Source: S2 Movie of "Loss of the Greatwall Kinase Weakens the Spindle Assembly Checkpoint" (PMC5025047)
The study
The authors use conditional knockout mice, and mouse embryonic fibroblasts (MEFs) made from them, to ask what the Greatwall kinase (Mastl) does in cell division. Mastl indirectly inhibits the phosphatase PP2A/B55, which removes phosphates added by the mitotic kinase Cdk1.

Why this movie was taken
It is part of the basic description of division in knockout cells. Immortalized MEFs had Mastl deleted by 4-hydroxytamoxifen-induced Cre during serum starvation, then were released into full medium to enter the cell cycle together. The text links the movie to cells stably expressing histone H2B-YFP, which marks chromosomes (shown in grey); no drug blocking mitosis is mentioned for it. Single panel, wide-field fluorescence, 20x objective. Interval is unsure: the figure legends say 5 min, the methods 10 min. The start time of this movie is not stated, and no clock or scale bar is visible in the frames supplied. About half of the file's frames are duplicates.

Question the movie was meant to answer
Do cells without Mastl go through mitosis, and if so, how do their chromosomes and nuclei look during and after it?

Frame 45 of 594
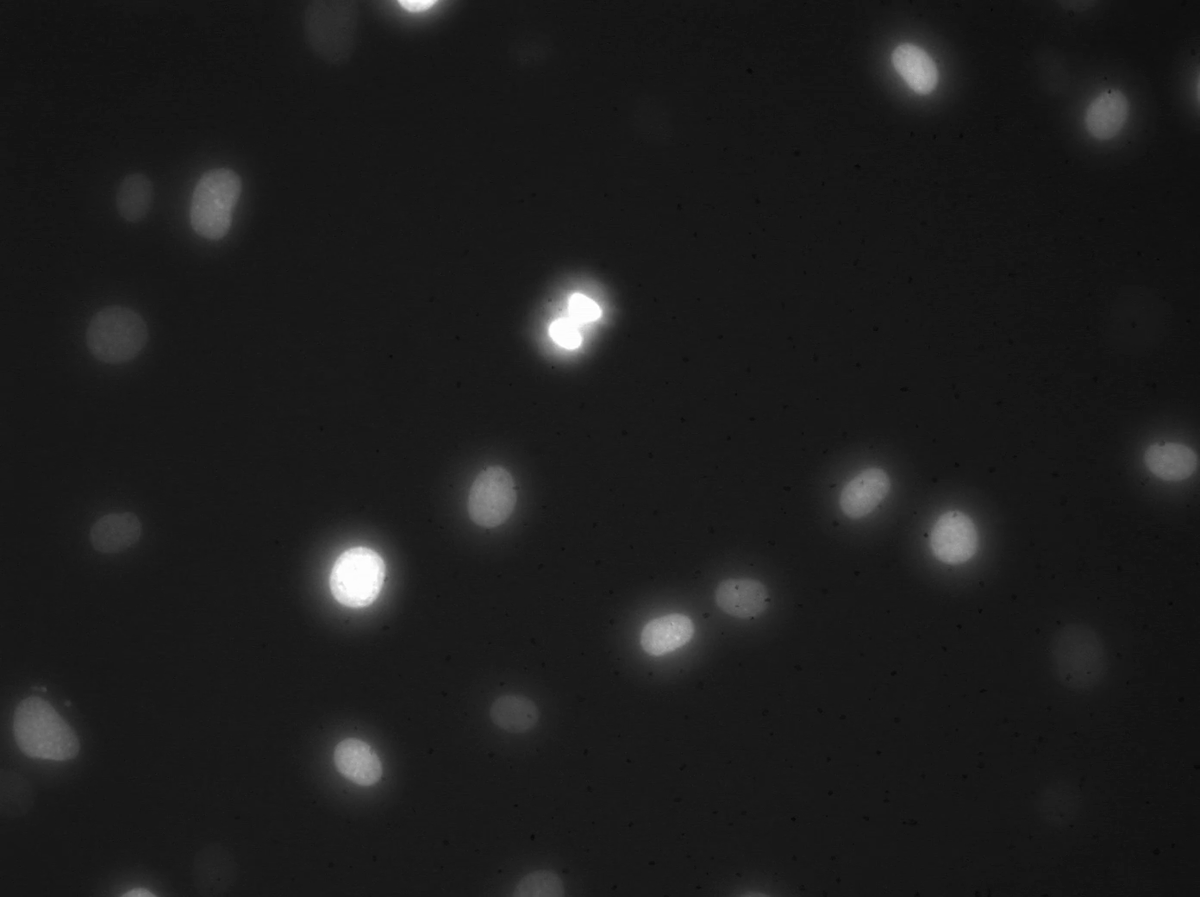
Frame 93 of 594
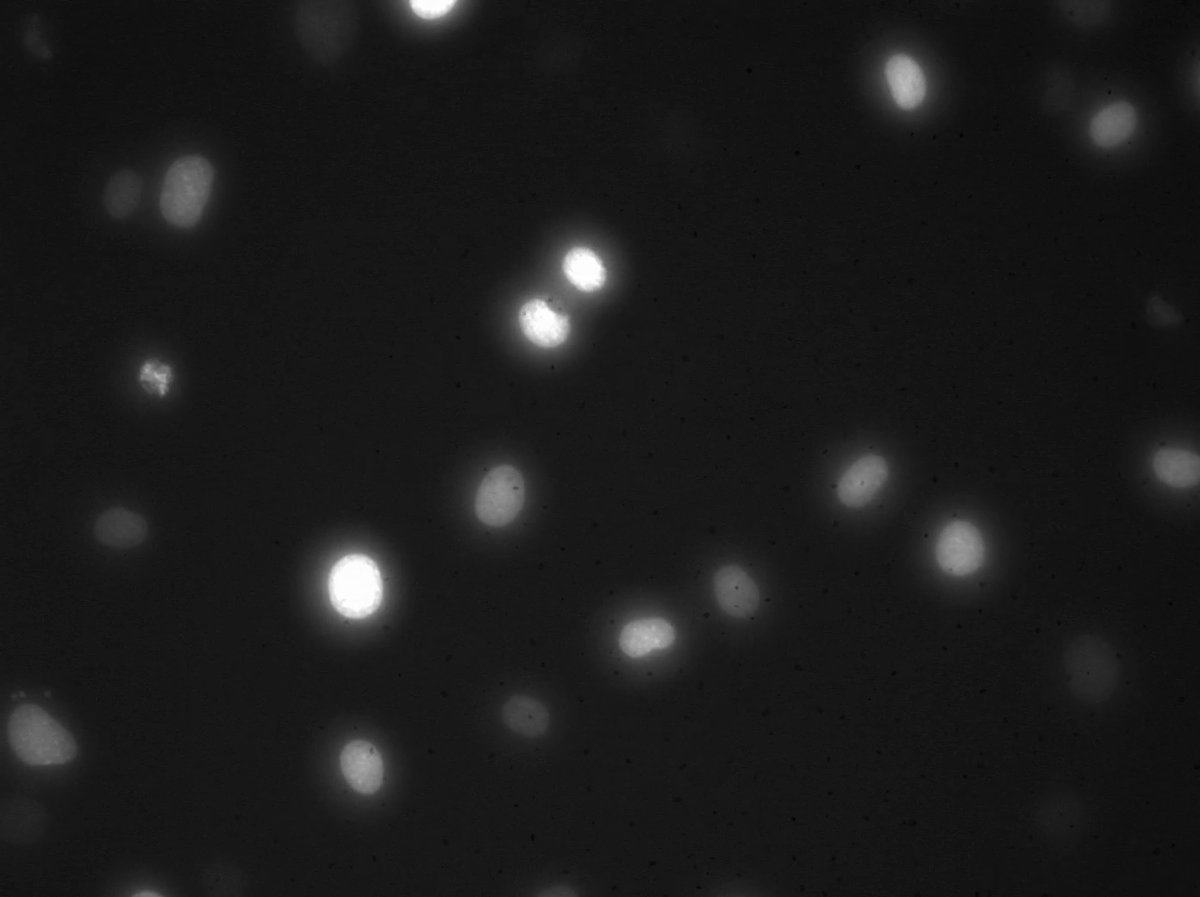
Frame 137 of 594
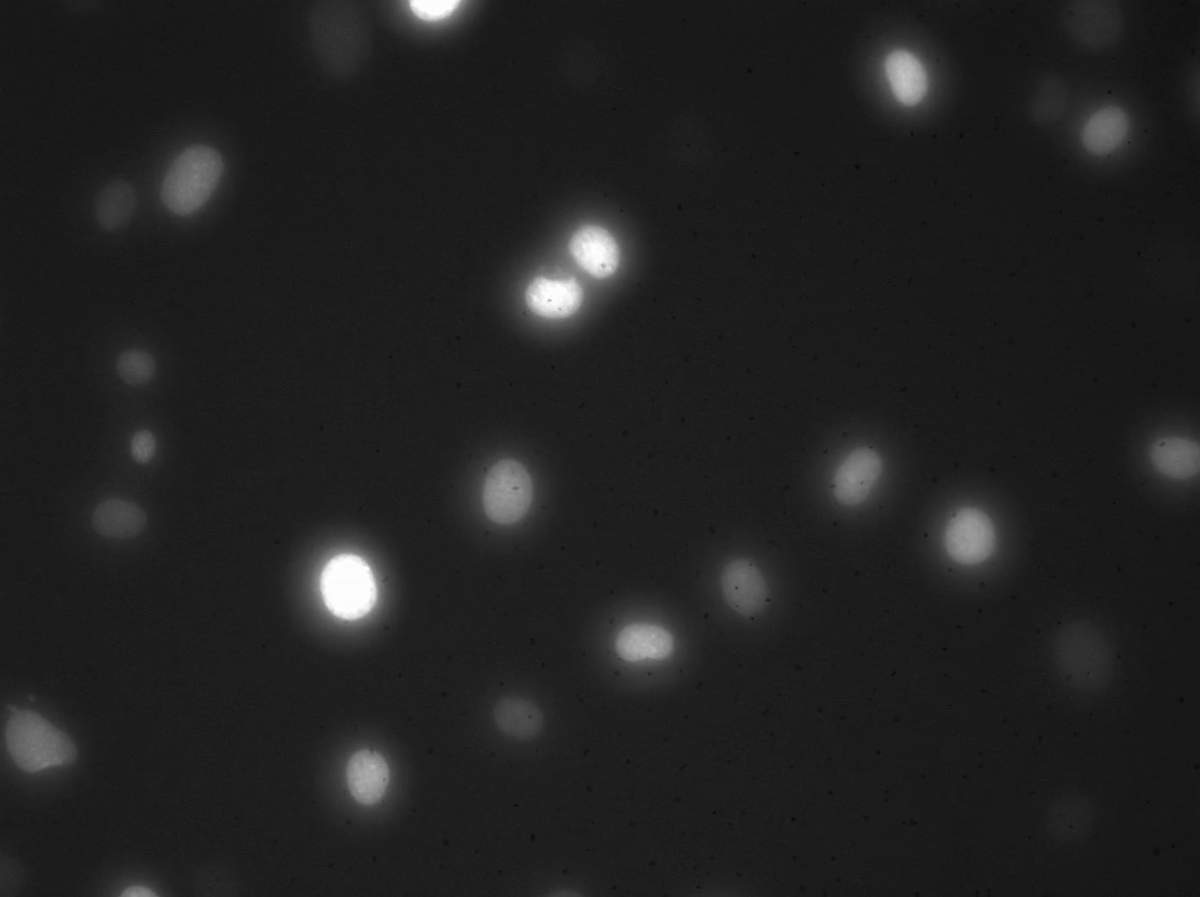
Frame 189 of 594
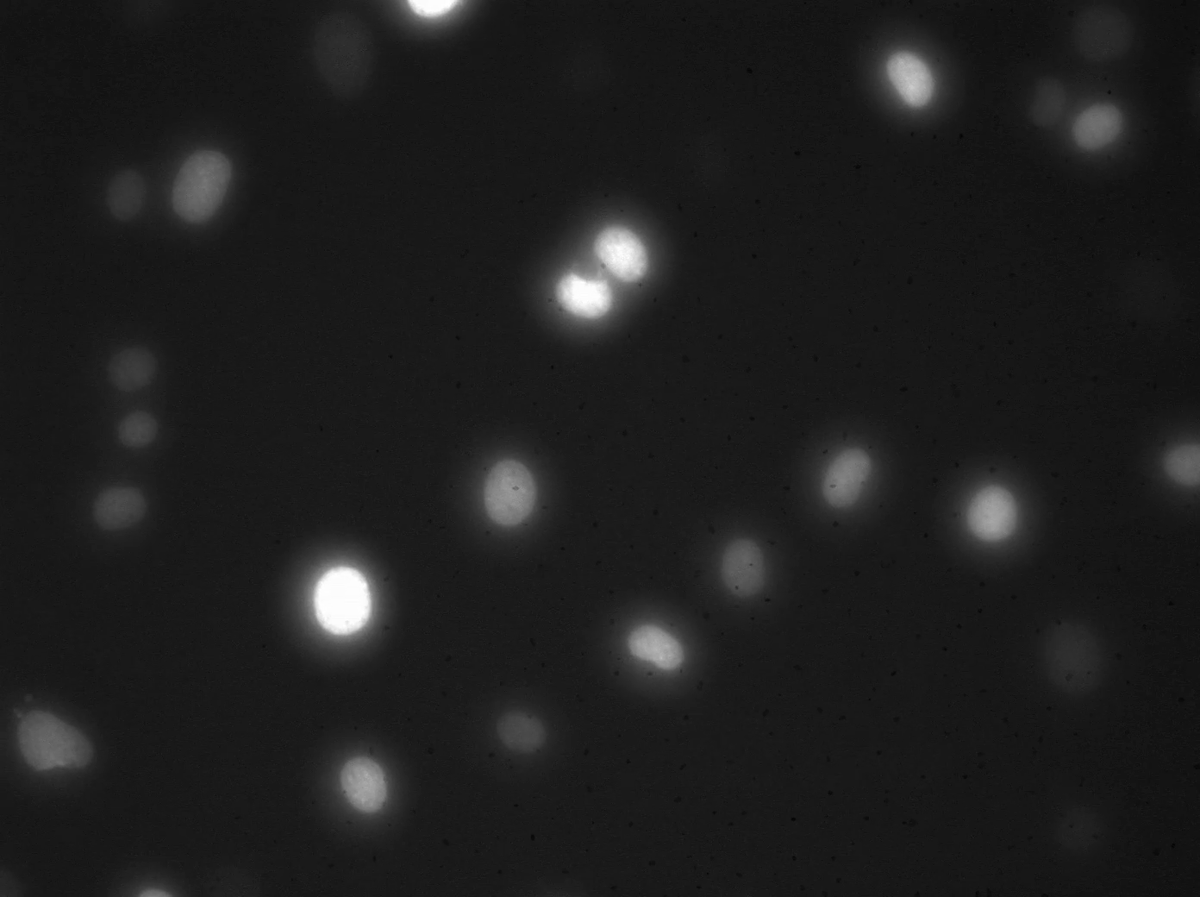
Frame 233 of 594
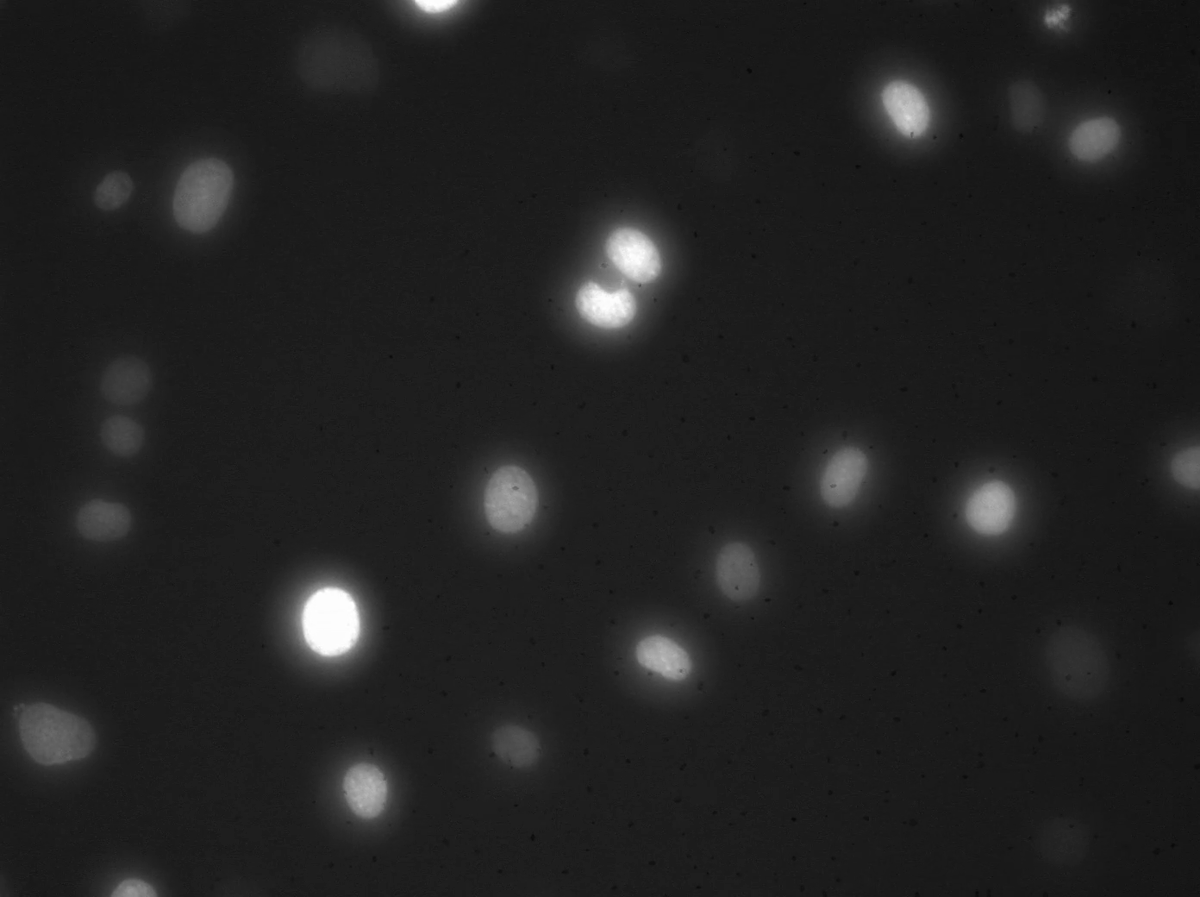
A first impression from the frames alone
Time spent condensed before anaphase varies about five-fold, and the longest mitoses come late. Frames: the first two dividers take about 14 and 13 frames from condensed chromosomes to first separation. Later cells take about 30-37, and one takes about 72. A faint cell still divides cleanly in about 14 frames late in the movie, so elapsed time alone does not set the length. Established: Mastl loss relieves inhibition of PP2A/B55, and an active spindle checkpoint can delay anaphase. Inference: the population may mix cells with residual Mastl or escaped deletion with fully depleted cells, where alignment fails and the checkpoint holds anaphase. DNA damage or light damage that builds up during filming is a real alternative. A simple model in which excess phosphatase only shortens mitosis does not predict these long mitoses.

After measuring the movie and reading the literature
Knockout cell divisions vary in length, slowest late
In one field of Greatwall-knockout mouse cells, 12 timed divisions took from 12 to about 70 frames and four of the five that took 32 or more came after four-fifths of the others, but the paper already plots longer, more variable knockout mitoses, and light damage could give the late trend.

What could not be tested comes first. There is no undeleted or low-light control film and no Mastl, checkpoint or damage marker, so no cause can be shown. The late trend itself does not reach significance in fully timed cells.

Cells lacking the Greatwall kinase (Mastl) do enter mitosis. I timed 12 in this one field, from nuclear collapse to first separation. They take 12 to 70 frames. Four of 12 take 32 or more, all entering after frame 300; seven of the eight quicker ones enter earlier, and one faint cell divides in 12 frames at 383-395. The first reader's numbers hold. The five-fold figure rests on one cell; without it the range is three-fold. Entry and duration correlate at 0.53 (p=0.08), or 0.62-0.66 if incompletely filmed late cells are added at lower bounds. Duplicate frames, interval change and label brightness do not explain the spread.

Do slow cells wait because chromosomes fail to line up? Five of five measurable quick cells hold a plate within 4-11 frames. Two of three measurable slow cells do so late, one only at some thresholds; the third has a plate early and is still slow. Saturation makes three further cells unusable, two of which I had wrongly counted in support. The alignment reading stays the best one, at about 0.55.

Do quick cells keep some Mastl? Among nine cells with a followable outcome, the four whose nuclei stay apart are the four quickest, and the five that rejoin or become lobed are slower. That favours a mixed population more than I first allowed. But it was scored afterwards by eye, the gap is one frame, and two rejoining cells were near normal in length.

The source paper has the main point: prolonged unperturbed mitosis, blamed on poor alignment, citing this movie, and Fig 2C plots about 17-26 min for controls and 18-43 for knockouts. This fits if frames are about 1 min apart, which I infer. I did not find duration plotted against entry time there. PMC10620154 found that correlation, with delayed alignment, from strong light alone. S1 shows five events in 29 images, too few and too coarse to test it.

Verdict: spread confirmed in 12 cells, late trend suggestive, cause untested. What is left as new is an ordering in one field that light damage, uneven depletion or chance could each give.

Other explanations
(1) Cumulative light damage (about 0.4 as contributor). For: PMC10620154 reports mitotic duration rising with entry time and delayed alignment under strong blue light; 594 exposures here. Against: Q separates in 12 frames at 383-395; duration is unrelated to label brightness (rho -0.02, n=9), a weak proxy. Needs an undeleted control under the same light; none exists.
(2) Mixed Mastl depletion (about 0.35, raised after this check). For: in 9 cells with followable outcome, the 4 whose daughter nuclei stay apart by eye are the 4 shortest (Q 12, B 13, A 14, D 17) and the 5 that rejoin or become lobed are the longest (E 18, C 19, F 32, H 33, I 36). Against or limiting: scored post hoc and unblinded; the D/E gap is one frame, within error; C and E have near-normal length yet the null outcome, so length alone does not mark escape; A shows a thin link at frame 46; Q leaves view by about 420; D is out of plane; K ends too early. No Mastl readout.
(3) Chance (about 0.25 for the trend, under 0.05 for the spread): 12 cells, one field.
(4) Duplicates, interval change: tested, not supported. Saturation: not a cause of the spread but voids plate shape in A, F, L.
(5) Higher ploidy or previous failed division: not measurable.
(6) Slow cyclin B1 loss after Mastl depletion (PMC4400591) could lengthen a cell with a plate, such as I: untested.

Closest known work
Nearest: PMC5025047 (source, opened): same cell type; plots prolonged, widely spread null mitosis and offers the alignment explanation. Left as new: only the ordering by entry time and by outcome in one field.
PMC10620154 (opened): H2B-labelled RPE1 cells; duration rises with entry time and alignment is delayed under strong light. Same trend without Mastl loss; differs in cell type, illumination and absence of deletion.
PMC4400591 (opened, passages): MASTL RNAi; impaired cyclin B1 destruction and DNA bridges; no duration-versus-entry analysis in the passages read.
PMC5301161 (opened, passages): Mastl-null germ cells fail anaphase; cites prometaphase arrest and segregation defects in MEFs; no live timing in the passages read.
PMC7605441 (opened, passages): Mastl-null MEF chromosome defects are heterogeneous; no timing in the passages read.
PMC4770598: abstract only. Searches for the 2010 human and 2013 mouse Greatwall papers did not return them, so they are unread.

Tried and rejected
Rejected on measurement: duplicate or spliced frames as a cause of the spread; shortened interval late; dependence on label brightness.
Withdrawn after this check: use of F and L as measured cells without a plate, because saturation gives the same result in quick cell A; and the statement that quick cells C and E clearly count against mixed depletion, because outcome and duration rank together in 9 cells.
Not decided: S1 as a test of the trend.

